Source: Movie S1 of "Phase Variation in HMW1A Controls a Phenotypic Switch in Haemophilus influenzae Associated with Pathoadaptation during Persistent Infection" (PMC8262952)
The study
The authors examine how variants and expression levels of the surface adhesin HMW1A affect the way NTHi interacts with human airway epithelial cells, using laboratory strains and clinical isolates.

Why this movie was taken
Earlier work, using fluorescence microscopy, linked the HMW1A allele of strain 86-028NP (an otitis media isolate) to high epithelial invasion, but the dynamics in living cells had not been observed. Here, living A549 human airway epithelial cells were loaded with Lysotracker red DN99 (red, acidic compartments) and then infected with 86-028NP carrying the GFP plasmid pRSM2211 (green, bacteria). The grey background is differential interference contrast (DIC). Imaging began 15 min after infection, set as 0 min; one frame every 3 min, 20 frames, printed clock 0 to 57 min. The inset at top right appears to be an enlargement of the white-boxed bacterial group, apparently fluorescence only. Printed scale bar 100 µm, which looks large for these cells.

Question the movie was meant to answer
Do the bacteria enter living epithelial cells, in what form and how fast, and how do their positions relate to acidic compartments over time?

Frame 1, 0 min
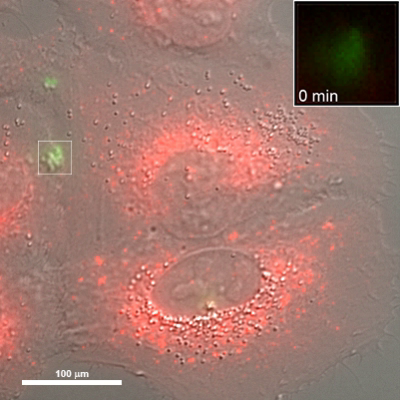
A549 cells, a lung-derived epithelial line, are meeting nontypeable *Haemophilus influenzae*, a small bacterium without flagella that holds on to host cells with surface adhesins. HMW1A is one of these, and in other work it binds sialylated host glycans. Adhesion can lead to uptake by macropinocytosis or other endocytic routes, and the host cell normally acidifies such vacuoles as they mature through late endosomes to lysosomes. The experiment asks whether bacteria carrying this invasion-linked allele enter, singly or in groups, and whether acidic compartments then gather around them.

Fifteen minutes into infection, the host cells are well spread with intact nuclei, and Lysotracker marks a dense perinuclear pool of acidic organelles plus scattered peripheral vesicles. The many refractile granules, most without matching Lysotracker signal, are probably lipid droplets. The GFP-expressing bacteria already sit in compact clusters, two of them over thin peripheral cytoplasm away from the densest acidic pools. The boxed cluster has no clear Lysotracker signal around it; its blurred GFP may mean it lies above the focal plane, on the cell surface, but one plane cannot prove that. A weaker, mixed signal beside the lower nucleus could be another bacterial group or autofluorescence. The nuclei make the 100 µm bar implausible.

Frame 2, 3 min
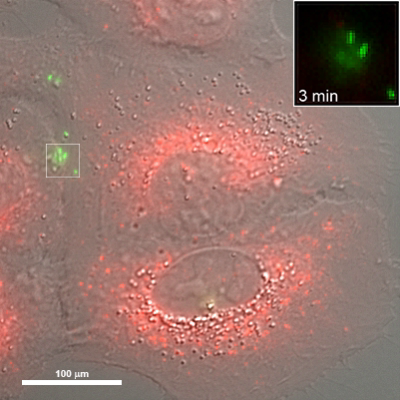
The boxed bacterial group now resolves into separate short rods: two in-focus bodies, one perhaps a pair, stand out against a remaining haze of GFP. Bacteria therefore sit at different heights, some now in the imaged plane and others still above or below it. The DIC detail of the upper cell and the thin cell margins has also changed, so a focus shift probably explains much of the sharpening; descent into the cell is possible but not shown. Two small GFP bodies appear just outside the group. They may have detached, settled from the medium or come into focus; three minutes is too short for growth to explain them.

One faint Lysotracker spot lies near the group without overlapping it, so there is still no sign of an acidic vacuole. Elsewhere, peripheral Lysotracker vesicles have rearranged, consistent with ongoing organelle traffic. The mixed signal beside the lower nucleus stays put, leaving its identity open.

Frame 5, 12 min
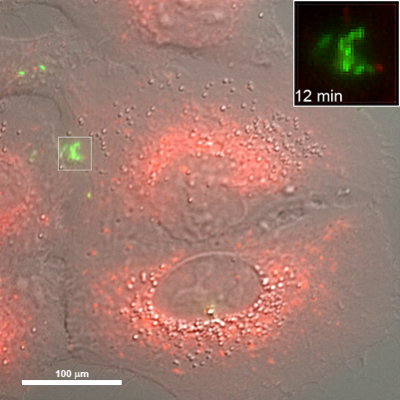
The boxed bacteria are being carried together toward the central part of the upper cell, in small steps of similar size between frames. NTHi has no flagella, and the smaller group nearby goes the opposite way and splits into two separate bodies, so neither swimming nor stage drift explains this. The host probably supplies the force, perhaps through cortical actin flow coupled to surface-bound bacteria, or by moving a vacuole that holds them. The slow, steady pace fits actin-linked drift, but does not exclude vacuole transport.

Within the group, more rods come into focus and rearrange from a rounded cluster into a bent, touching row. The bacteria can therefore still shift against one another, while focus accounts for part of the change. A Lysotracker spot now borders the outermost rods without enclosing them, a contact that could be chance.

A separate bacterium, nearer the cell centre, is the first to look acidified. If it is the body that lay beside the group at 3 min, it jumps inward by 6 min with almost no Lysotracker, then gains a clear signal by 9–12 min, about 24–27 min after infection, while staying GFP-bright. It is probably already in a vacuole, though one plane cannot exclude an overlying acidic vesicle. Entry of the boxed group remains unproven.

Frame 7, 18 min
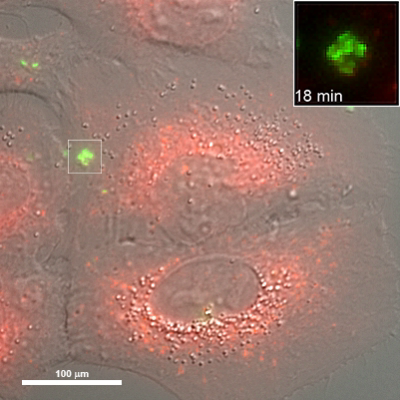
The upper A549 cell keeps moving the boxed bacteria inward while they gather from a bent row into a compact, rounded cluster. The steps remain similar, and the separate bacterium nearer the cell centre travels the same way, slightly farther. This favours a shared host process, such as inward cortical actin flow or transport of vacuoles, over random motion. One faint GFP body stays behind as the group advances, so not all neighbouring bacteria are coupled to it. Compaction may reflect bacterial adhesion or a tightening membrane pocket, though focus could contribute.

The acidic contact seen at 12 min did not last, and only weak Lysotracker signal now touches the cluster's edge, with no enclosing ring. The separate bacterium, however, keeps its Lysotracker signal while moving, and its GFP begins to dim. A chance overlap would not be expected to travel with it, and autofluorescence would not have been absent at 3 min, so this single bacterium is probably inside an acidic vacuole before the group is. In the other group, the two separated bacteria draw closer together. Entry of the boxed group is plausible but still unproven.

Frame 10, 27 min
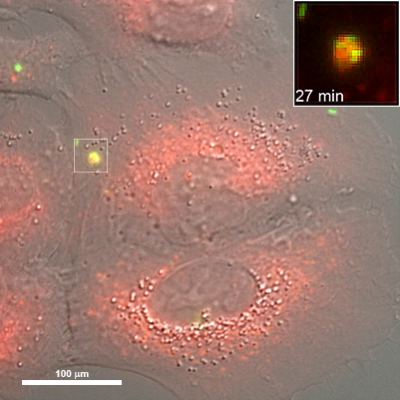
The upper A549 cell now appears to hold the boxed bacteria in an acidic compartment, the first strong evidence in this movie that the group is inside. Lysotracker, a weak base trapped where proton pumps acidify a lumen, appears as a discrete patch within the cluster at 21 min, covers one side by 24 min and most of it by 27 min, about 42 min after infection. This patchy start suggests lysosomes docking and fusing, or several tight vacuoles acidifying in turn. Meanwhile the cluster shrinks into a rounder body and keeps drifting inward, as a tightening vacuole would.

Its total GFP falls by about a fifth, probably through acid quenching or bacterial damage, though focus may contribute; fading does not prove killing. Another bacterium, newly in focus at the far margin of this cell, is GFP-bright with no Lysotracker signal, arguing against bleed-through. The single bacterium acidified earlier stays Lysotracker-positive and dimmer. A rod touches the cluster at 21 min, then jumps outward between 24 and 27 min, with at most a weak Lysotracker signal. In the neighbouring cell, two bacteria merge into one compact spot beside, but not within, acidic vesicles, so acidification is not synchronous.

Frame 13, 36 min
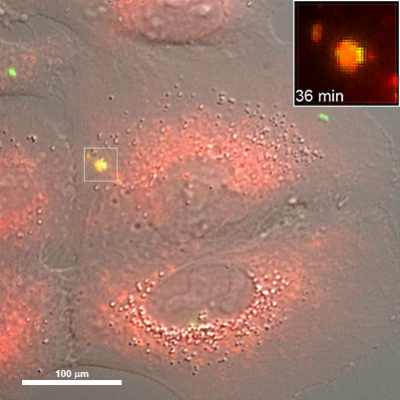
The upper A549 cell keeps the boxed bacteria in an acidic compartment, and acidification now spreads through nearly the whole group. By 30 min Lysotracker fills most of the cluster and remains through 36 min. GFP persists more weakly throughout, hidden in the merged view by the strong Lysotracker signal, and is brightest at one edge. That bacterium may occupy a separate, less mature vacuole, or be more intact, since low pH dims many GFPs.

The rod that jumped outward swings back beside the cluster by 33 min. Its GFP dims by 30 min as weak Lysotracker appears, and by 36 min the Lysotracker signal is clear, so a single bacterium probably follows the same route about 10 min later. Lysotracker rising as GFP falls is not what bleed-through would give.

On the opposite side of this cell, another bacterium also drifts toward the nucleus, fitting centripetal actin flow. It stays bright and Lysotracker-negative, so inward travel alone does not mean acidification. It now appears two-lobed, perhaps constricting to divide, though tilt or focus could explain this. The neighbouring cell's bacteria still lack a clear Lysotracker signal.

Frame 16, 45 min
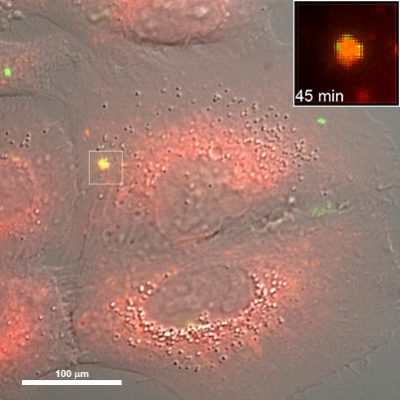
The upper A549 cell keeps its boxed bacteria acidified, now for about 18 minutes, so this looks like a stable, mature phagosome-like compartment. Lysotracker fills the compact cluster. GFP also persists through it, with brighter patches at the rim that shift position. Some bacteria may retain active GFP, but this does not show that they survive. Inward drift continues in smaller net steps, still well short of the nucleus.

The smaller Lysotracker-positive bacterium leaves the cluster again, jumping outward along the cell edge between 36 and 39 min and then slowing. If this is the same body, it repeats the outward jump of 24–27 min, and such abrupt back-and-forth travel fits a vacuole on microtubule motors better than passive actin flow. A second small body carrying Lysotracker and GFP lies close on the nuclear side at 42 min and farther off by 45 min, possibly the single bacterium acidified first.

Across the cell, the two-lobed bacterium turns and creeps inward, still Lysotracker-negative; persistent lobes favour a dividing cell or pair.

Faint GFP bodies appear by 39 min and persist at the changing, ruffled border between the two cells. They are probably newly landed or captured bacteria, slightly out of focus; uptake is not shown.

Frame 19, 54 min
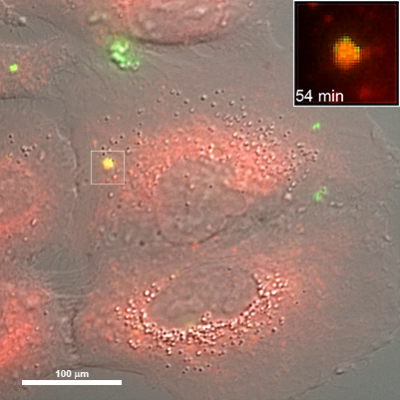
The upper A549 cell keeps the boxed bacteria in one acidic compartment, which stays compact and creeps slightly inward, with GFP persisting throughout and brightest at the rim. A small rod-like body carrying both Lysotracker and GFP lies close by at 51 min, so it is probably another bacterium in its own vacuole; at 54 min a faint Lysotracker extension touches the cluster, but fusion is not shown. The acidic body that had jumped outward turns back toward the cluster by 51 min and is nearer still at 54 min; this reversal further favours motor-driven vacuole transport.

A large GFP-bright clump appears by 51 min over the thin margin near the top cell and sharpens by 54 min. That is far too fast for growth, so a preformed aggregate has probably settled from the medium. NTHi can thus arrive already grouped, and new contacts continue alongside mature compartments.

At the border between the two cells, scattered rods gather into a tighter group that shifts toward the upper cell, probably drawn together by membrane ruffling or mutual adhesion. They and the two-lobed bacterium, still creeping inward, remain Lysotracker-negative. The neighbouring cell's merged bacteria stay GFP-bright but now overlap a weak Lysotracker spot, so they may be starting to acidify: timing still differs between groups.

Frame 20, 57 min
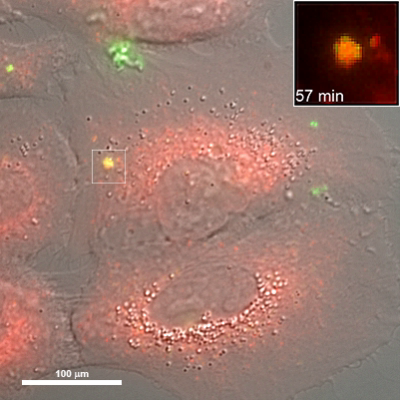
The upper A549 cell still holds the boxed bacteria in one compact acidic compartment at 57 min, about 72 min after infection and 30 min after Lysotracker covered most of the group. The compartment barely moves. GFP persists throughout it, at a little over half its 21 min level, and brightest at the rim, so neither escape nor complete loss of GFP is seen. A small body carrying Lysotracker and weak GFP lies clear of the cluster, probably a separate acidified bacterium that has not fused. The acidic body near the cell edge shifts slightly outward again, too little to count firmly as another reversal.

The two-lobed bacterium turns but hardly advances, still Lysotracker-negative, as are the border group and the large clump, whose rods shift but stay together. The neighbouring cell's bacteria keep their weak Lysotracker signal. The movie therefore supports group entry followed by acidification within roughly 35–45 min of infection for one cluster, with at least one single bacterium probably acidified earlier and another slightly later. Bacteria arriving or coming into view later remain non-acidified, either outside or in immature vacuoles. Bacterial survival remains untested.

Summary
A549 cells gathered surface-adherent NTHi, moved them inward and acidified one group and at least two small bodies. At 0 min (15 min after infection), bacteria already sat in clusters over thin peripheral cytoplasm without clear Lysotracker signal. By 9–12 min a separate single bacterium was gaining Lysotracker, and it kept the signal while moving inward and losing GFP. The boxed group meanwhile drifted toward the nucleus as a bent row of rods. NTHi lacks flagella, so the host probably supplied the force, perhaps through cortical actin flow. The group compacted by 18 min, acquired a Lysotracker patch at 21 min and was mostly Lysotracker-positive by 27 min, while its GFP faded. This fits uptake into a vacuole, or several tight vacuoles, that acidified by proton pumping, probably with lysosomal fusion. The compartment stayed acidic and compact through 57 min, creeping more slowly, with GFP reduced to a little over half but present throughout and brightest at its rim. Another small body became clearly acidic by 36 min and moved back and forth along the cell edge. The neighbouring cell's bacteria gained a weak Lysotracker signal by 48–57 min. The bacterium at the far margin, the border group and a clump that appeared by 51 min, probably settling from the medium, stayed Lysotracker-negative.

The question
The movie answers partly. Entry is strongly supported for one group: Lysotracker appears within it at 21 min, covers most of it at 27 min and travels with it to 57 min. It probably entered as a cluster, since its bacteria were together beforehand. Single bacteria also appear to enter, one acidified about 24–27 min after infection, another by about 50 min. The group's acidification came about 36–42 min after infection; entry must have come earlier, but its moment is not visible because one plane cannot separate surface from interior. Acidic compartments did not gather steadily around the group beforehand; the contact at 12 min was brief. Lysotracker-negative bacteria could be outside or in immature vacuoles. In fixed A549 cells, 86-028NP and recombinants carrying its HMW1A allele lay as groups in enlarged LAMP-1-positive compartments, whereas recipients and the mutant were typically enclosed singly (PMC4849778). This movie fits that picture, but without another HMW1A variant it cannot show that the allele causes entry.

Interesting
First, the cluster's inward drift was fastest before and during acidification (0–27 min) and slowed roughly two- to threefold afterwards. The force could pass from surface-coupled actin flow to vacuole transport, or flow could simply weaken near the cell body. The slowing is clear, its cause a guess. Actin imaging, an outside-only antibody stain, and actin or microtubule inhibitors would test it.

Second, the bent row compacted before Lysotracker appeared, and acidity then spread patchily. GFP dimmed but persisted throughout, most brightly at the rim. The host may have closed one membrane pocket or merged several vacuoles, leaving some bacteria less damaged or in less acidic spaces. I am moderately sure of the sequence and unsure of the structure. Three-dimensional imaging with LAMP1, a pH-insensitive bacterial label and viability tests would help.

Third, the small body at the cell edge jumped outward at 24–27 min, when only weakly Lysotracker-positive, swung back by 33 min, jumped outward again after 36 min and turned back by 51 min. This suggests opposing microtubule motors acting on a vacuole even before strong acidification, provided it is the same body throughout, which is likely but not certain. Faster tracking with nocodazole or dynein inhibition would test it.

